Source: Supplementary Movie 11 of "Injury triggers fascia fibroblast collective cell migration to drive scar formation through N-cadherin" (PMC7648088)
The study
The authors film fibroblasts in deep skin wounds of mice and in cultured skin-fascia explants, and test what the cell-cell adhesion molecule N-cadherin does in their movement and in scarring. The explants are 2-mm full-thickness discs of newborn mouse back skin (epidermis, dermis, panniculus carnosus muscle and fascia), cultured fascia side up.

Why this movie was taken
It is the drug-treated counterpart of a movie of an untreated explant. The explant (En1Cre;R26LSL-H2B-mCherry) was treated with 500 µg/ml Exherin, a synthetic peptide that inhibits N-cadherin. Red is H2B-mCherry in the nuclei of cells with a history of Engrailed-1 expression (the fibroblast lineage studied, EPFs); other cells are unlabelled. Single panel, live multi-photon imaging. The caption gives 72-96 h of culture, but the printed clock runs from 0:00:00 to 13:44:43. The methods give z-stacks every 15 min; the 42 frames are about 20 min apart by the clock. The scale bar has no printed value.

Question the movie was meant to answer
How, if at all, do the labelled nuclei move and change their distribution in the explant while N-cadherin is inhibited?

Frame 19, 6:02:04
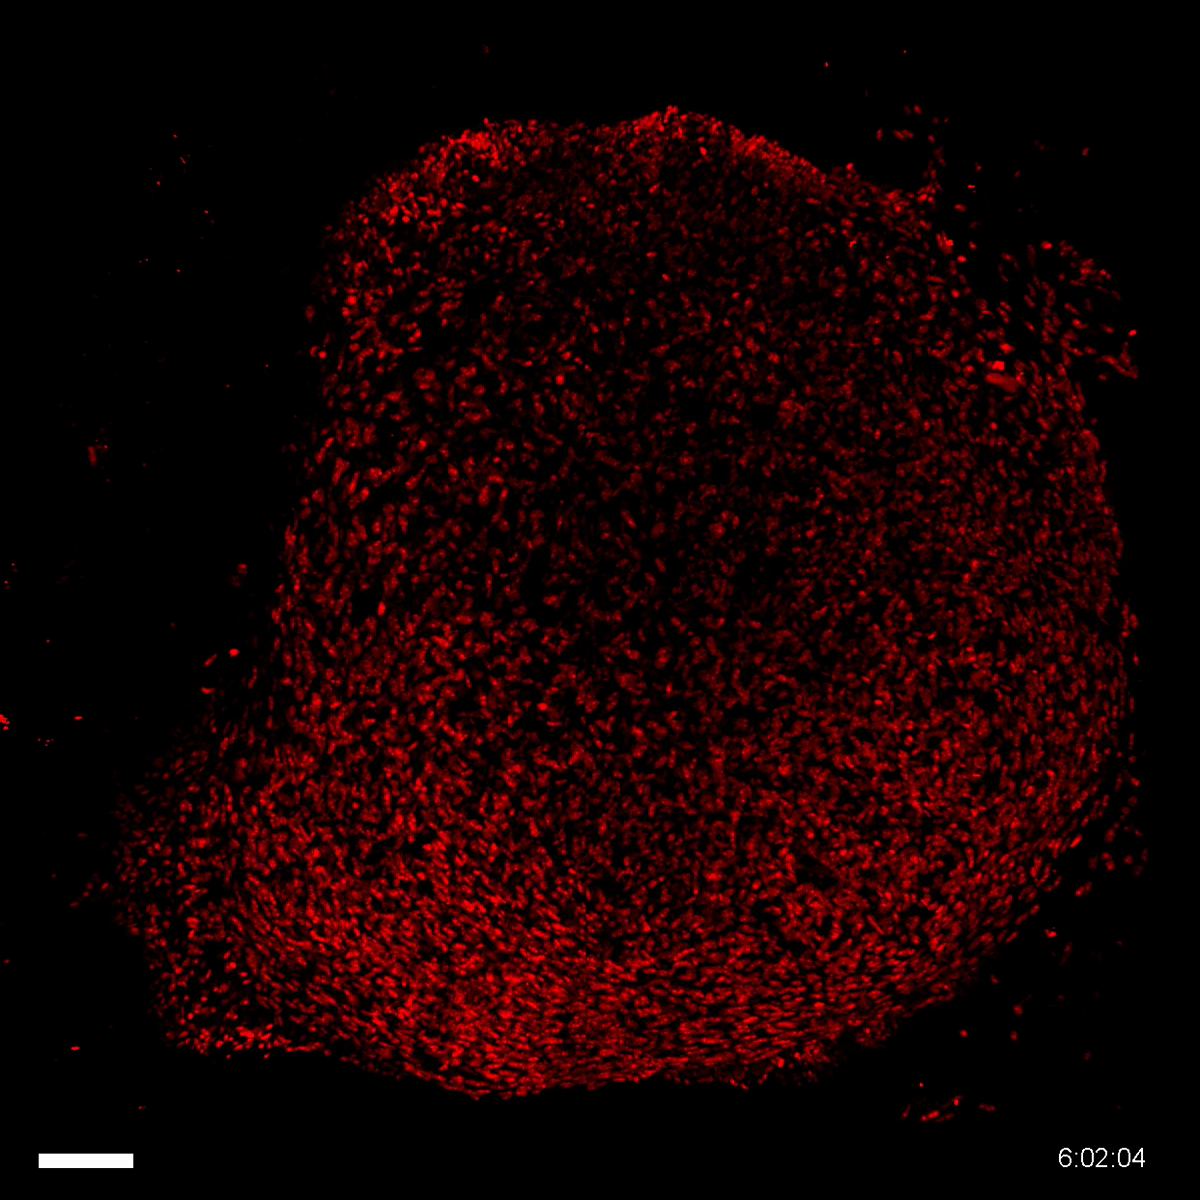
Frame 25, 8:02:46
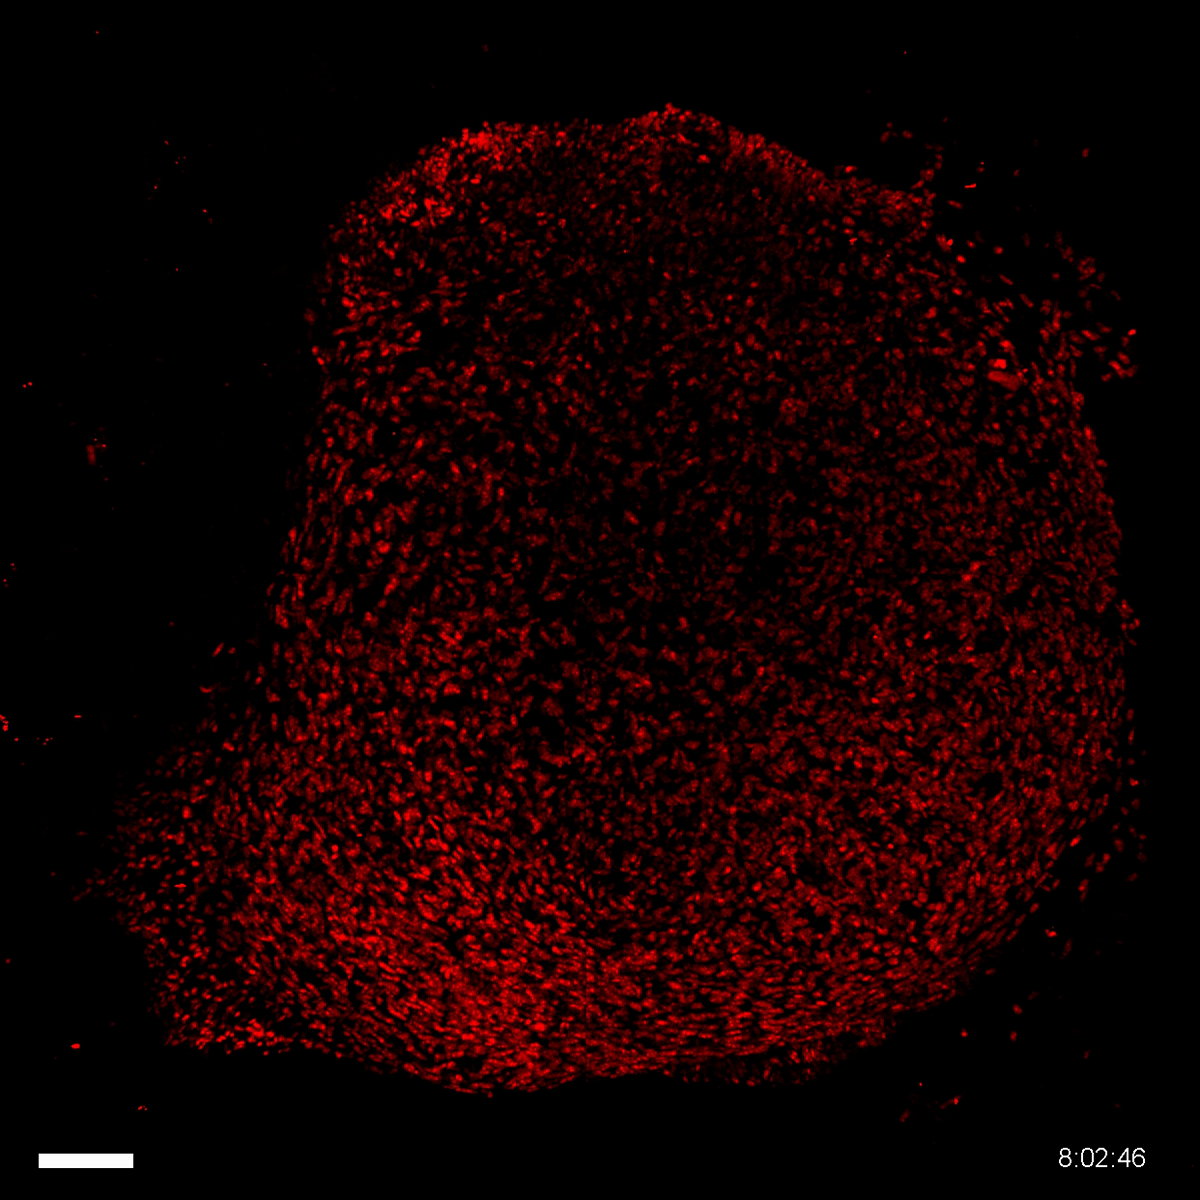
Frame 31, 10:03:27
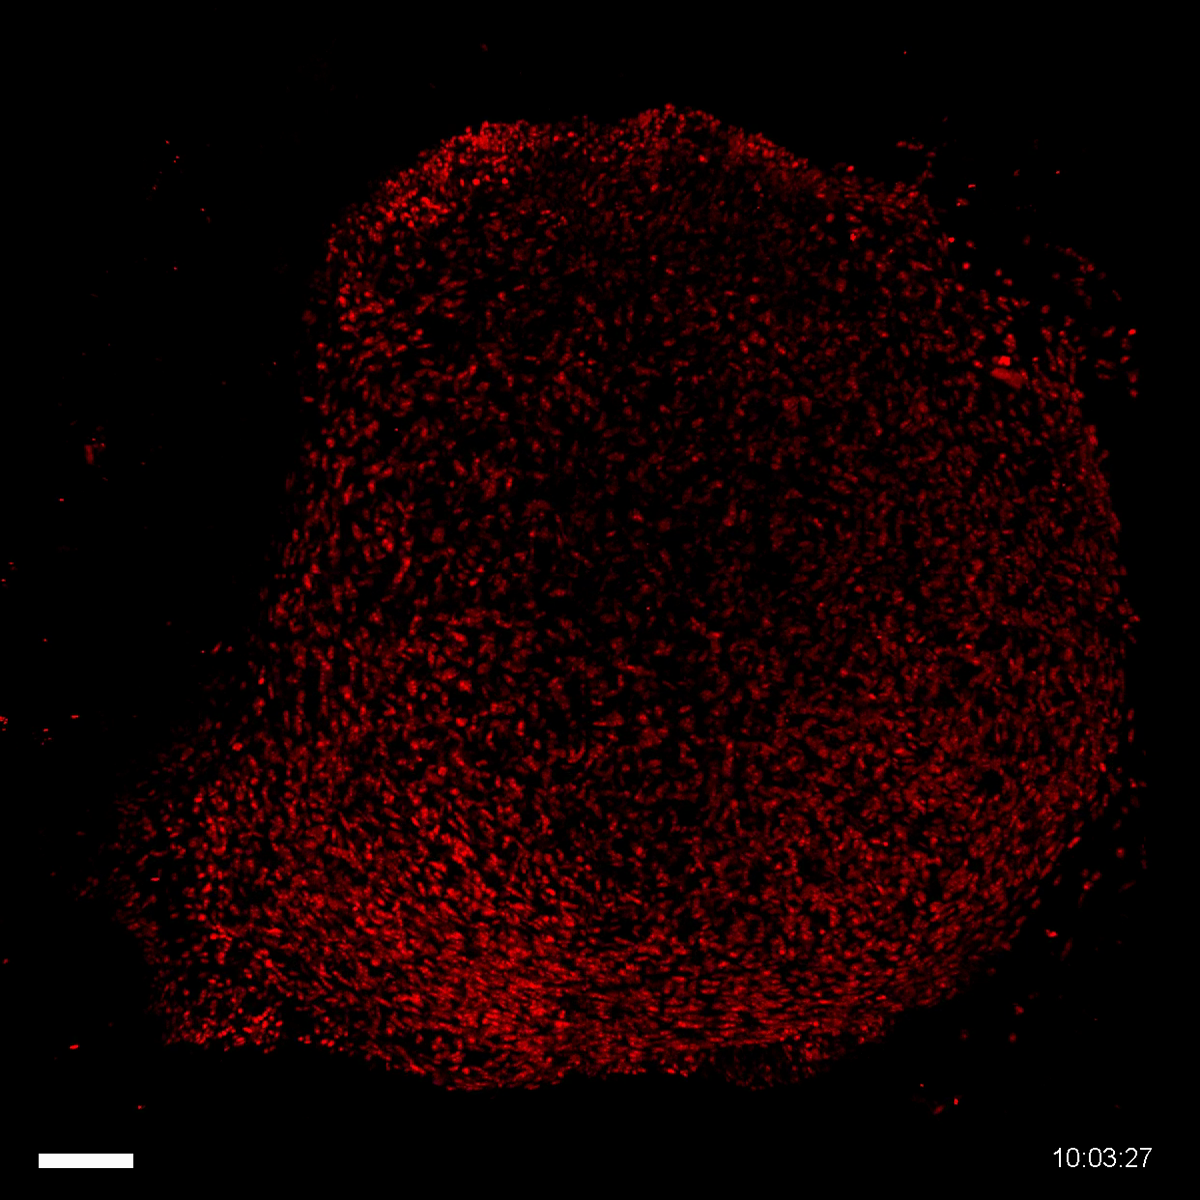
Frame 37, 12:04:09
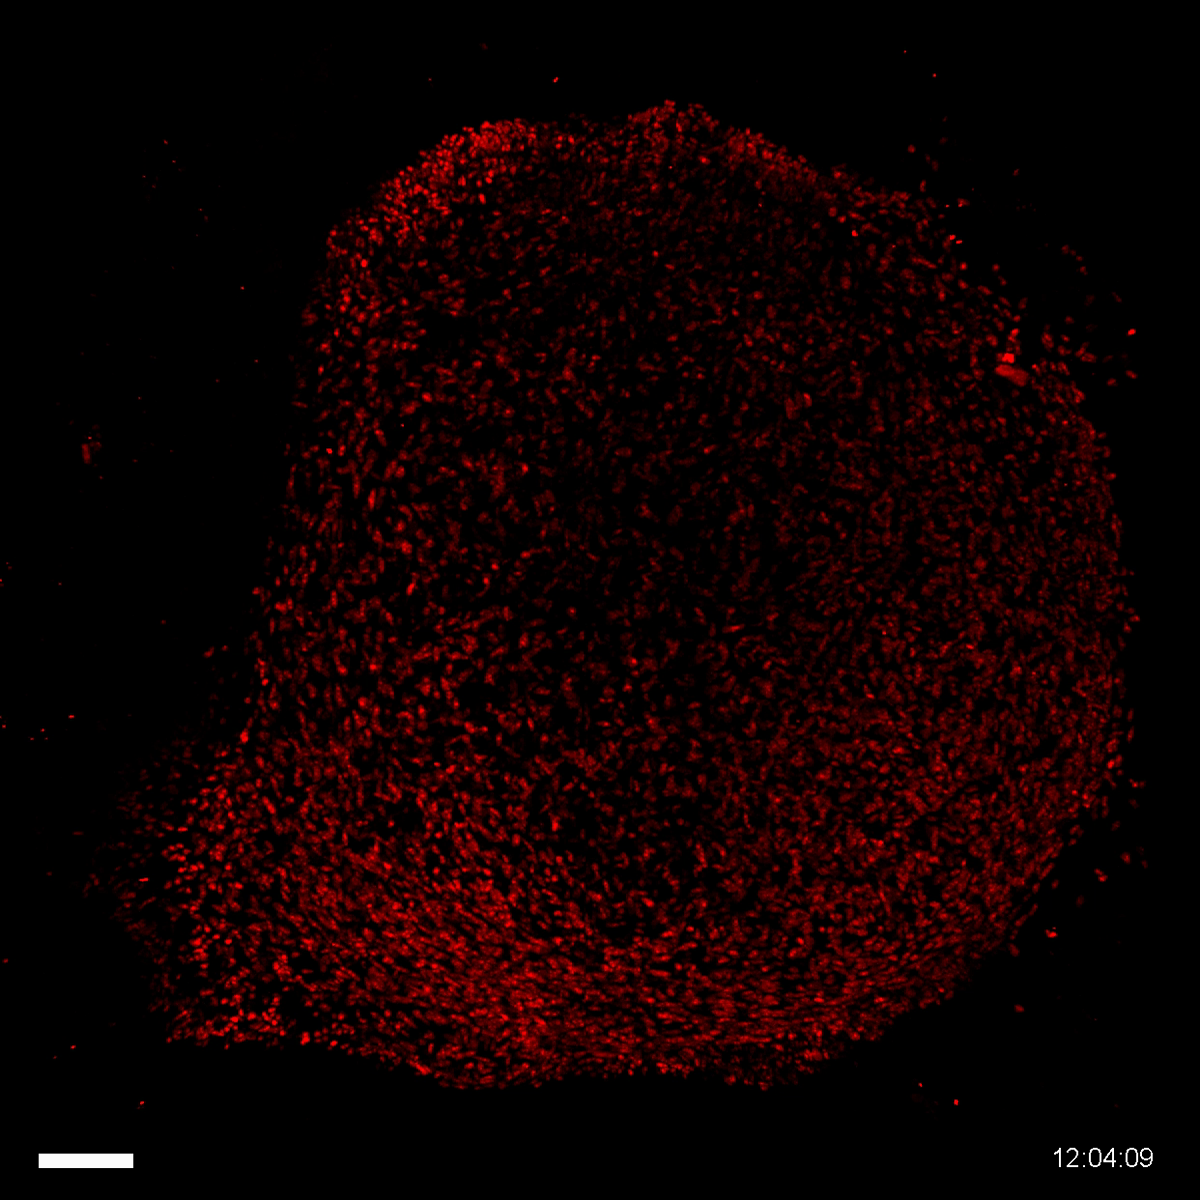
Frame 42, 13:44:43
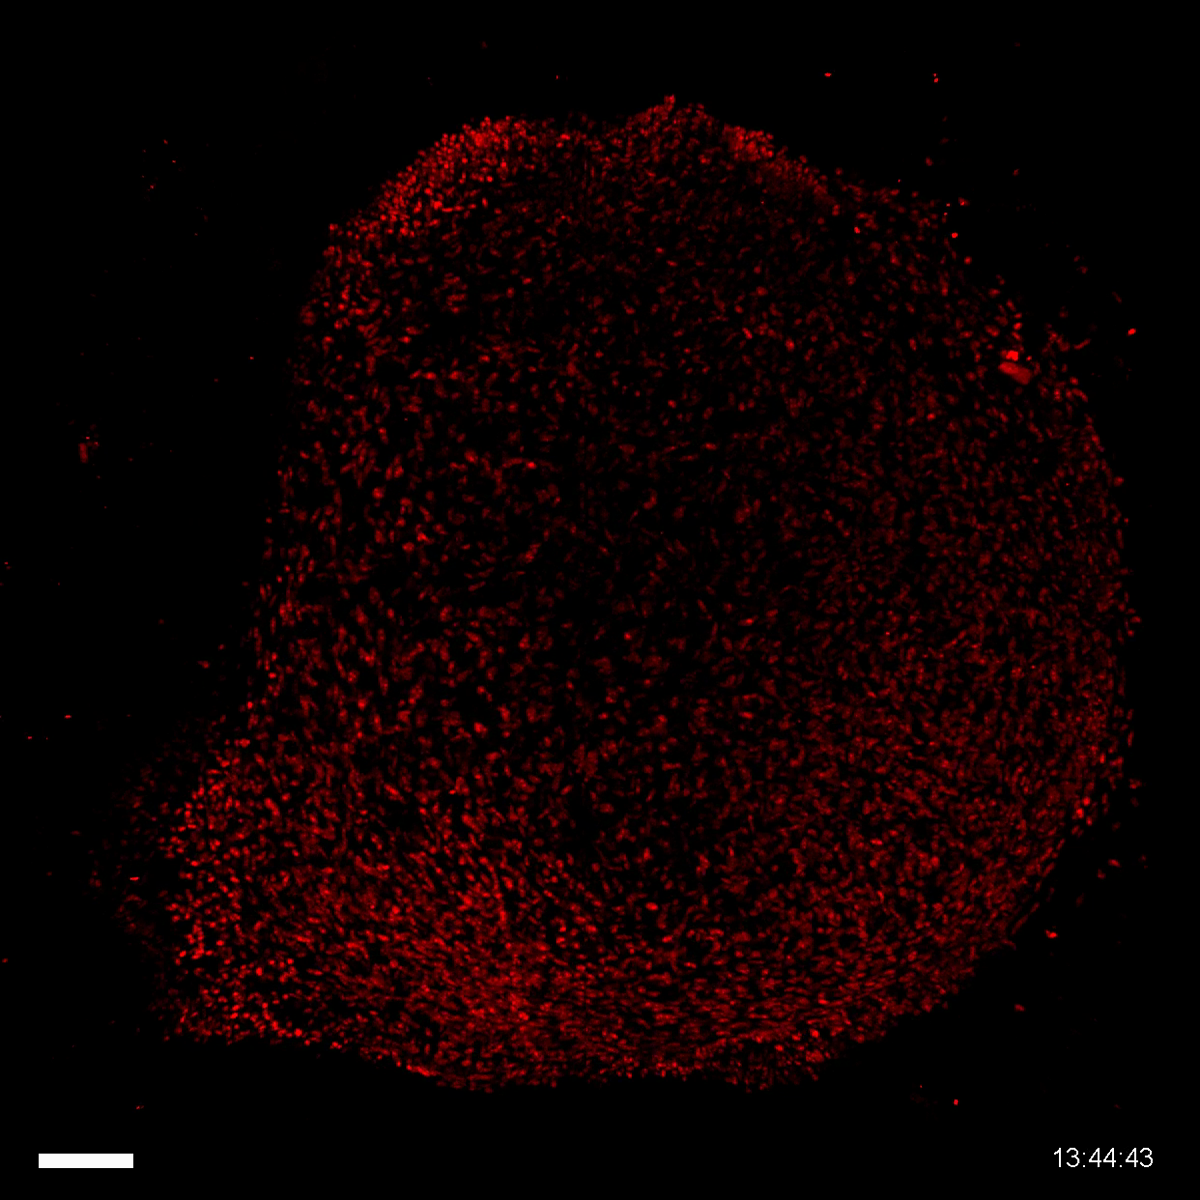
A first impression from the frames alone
The EPF layer advances by stick-slip: it accelerates off an anchored corner, then the flank jumps in one step. Seen: after hours of slowing, nuclei inside the corner speed up from about 8:20 while those at the tip stay, and a nucleus-poor gap opens between them. About two hours later the flank shifts inward in a single 20-min step, with little movement in the step before, and the rest of the disc hardly moves. Inference: tension is stored in a contracting cell-matrix layer and released as attachments fail one after another, the second perhaps loaded by the first. With N-cadherin inhibited, cell-cell junctions could be the weak links, but matrix or dish attachments could fail instead. The background predicts altered migration, not serial rupture and recoil.

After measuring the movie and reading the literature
Scar-forming tissue layer slips in sudden local jumps
In one drug-treated skin explant a patch of the scar-forming cell layer jumped inward within 20 minutes while its surroundings moved far less, but sudden local bursts also occur in both untreated explants examined, so the drug is not needed for them.

What could not be tested comes first: only nuclei are seen, 15-20 min apart, in one treated explant. Tension, rupture and any effect of the drug on how often such events occur are untested.

The first reader saw a corner of the Exherin-treated explant speed up, then the flank above it jump inward. Both motions are real. Corner nuclei slow from 5.0 to about 1.3 px per step, then reach 4.6 px at 27-28, while the tip stays. The zone between thins, but counts do not show an empty gap. At 33-34 a flank patch moves up to 8 px sideways, against about 1-2 px in the steps before and after. The outermost edge and the deeper tissue move less. Off-tissue specks hardly move, and the step is not a compression break. The patch does not spring back over the next hours. A detail was missed: the interior moved one step before the flank.

The telling comparison is untreated tissue. In Movie 5 a patch goes from 3.4 to 10.9 px in one 15-min step and then slows over about an hour, while other regions barely move. In Movie 4 two swarms each show a burst against nearly still red tissue, though both build up over several steps. That is 3 events in 2 of 2 untreated back-skin explants. The one oral explant shows none. So inhibited N-cadherin is not needed as a weak link. Sizes cannot be compared, because the scale bars are unlabelled.

The best reading is that a contracting layer, held at its margin, is let go in places and drawn inward. Displacement greatest near the margin and lack of return favour it; so does the fast-then-slow course in Movie 5, though the treated jump has little tail and Movie 4 ramps. An active contraction pulse, or a fold in depth, remains possible. 'Serial' failure rests on a single pair.

The paper partly has this. It describes periodic direction changes and 'periodic shrivelling and relaxation' in untreated tissue, and Fig 3i plots speed peaks near 9 and 11.8 h. If Fig 3i comes from Movie 5, which is inferred, the first peak matches the local burst and the second a whole-field shift, probably drift. For the treated movie the paper reports only diminished migration; the jump cannot be read from Fig 4i. Smooth-muscle sheets that fracture, retract and tear off are the nearest published relative opened. This is a new instance of a known kind. Its use is a caution that some 'swarm' speed may be recoil.

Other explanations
1. Active contraction pulse of the layer (about 22%). For: the paper describes untreated swarms changing direction every 1-2 h and 'periodic shrivelling and relaxation'; the interior moves at 32-33 just before the patch; Movie 4 ramps. Against: the patch does not relax back, and displacement peaks near the margin.
2. Buckling, folding or peeling in depth seen as sideways motion in a projection (about 15%). For: explants bend; no depth data here, so untested. Against: the same nuclei stay visible at similar brightness.
3. Stage, focus, tiling or codec artefact (under 3%). Against: still specks, smooth non-rectangular field, not at a compression break. The method does recognise rigid shifts: Movie 5 step 47 moves all five regions by about +1 to +2 px in x.
4. N-cadherin loss as a necessary cause (under 5%). Against: bursts in untreated Movies 4 and 5. Whether the drug changes their frequency or size is not testable with one treated explant; micrometre scales of the movies are also unresolved.

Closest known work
PMC7648088 (source, opened): same explants; plots speed peaks in untreated tissue as shrivelling and relaxation. Differs: no spatial map of the burst at its peak, no release reading, nothing on bursts under Exherin.
PMC10008632 (opened in passages), nearest outside paper: contractile smooth-muscle sheets open holes, retract, tear off the substrate and release tension; modelled as brittle viscoelastic fracture then dewetting. Same: contractile mesenchymal layer, sudden release then slowing. Differs: cultured cells on a substrate, no native fascia, no N-cadherin inhibitor.
PMC6650198 (abstract only): anchored fibroblast-collagen matrices contract when released. Differs: experimenter-made release.
PMC6498124 (abstract only): tensile force stored in matrix contributes to tissue tension.
Left as new: one local one-step inward jump in fascia explant under Exherin, and bursts of similar kind mapped in two untreated explants.

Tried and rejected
Rejected: stage drift or compression as the cause. Rejected: need for N-cadherin inhibition. Withdrawn: my earlier wording that untreated bursts are 'larger'. They are larger in pixels, but the movie bars are unlabelled (94 and 107 px long), the figure bars differ (100 um in Fig 4i, 50 um in Fig 2e), and steps are 20 versus 15 min, so sizes cannot be compared. Not kept: jumps in Movie 9 and large E in Movie 3. Movie 5 step 1 has high E only because the movie starts fast and slows. Against my reading: no empty gap; ramps in Movie 4; interior motion before the jump, and small outward motion of corner and flank in the last two steps (about 1 px), unexplained. A second smaller E peak in the treated movie (step 39, x 450 y 900, E 3.4) was not followed up. Searches for spontaneous slip events returned no direct match; this is a limited search.

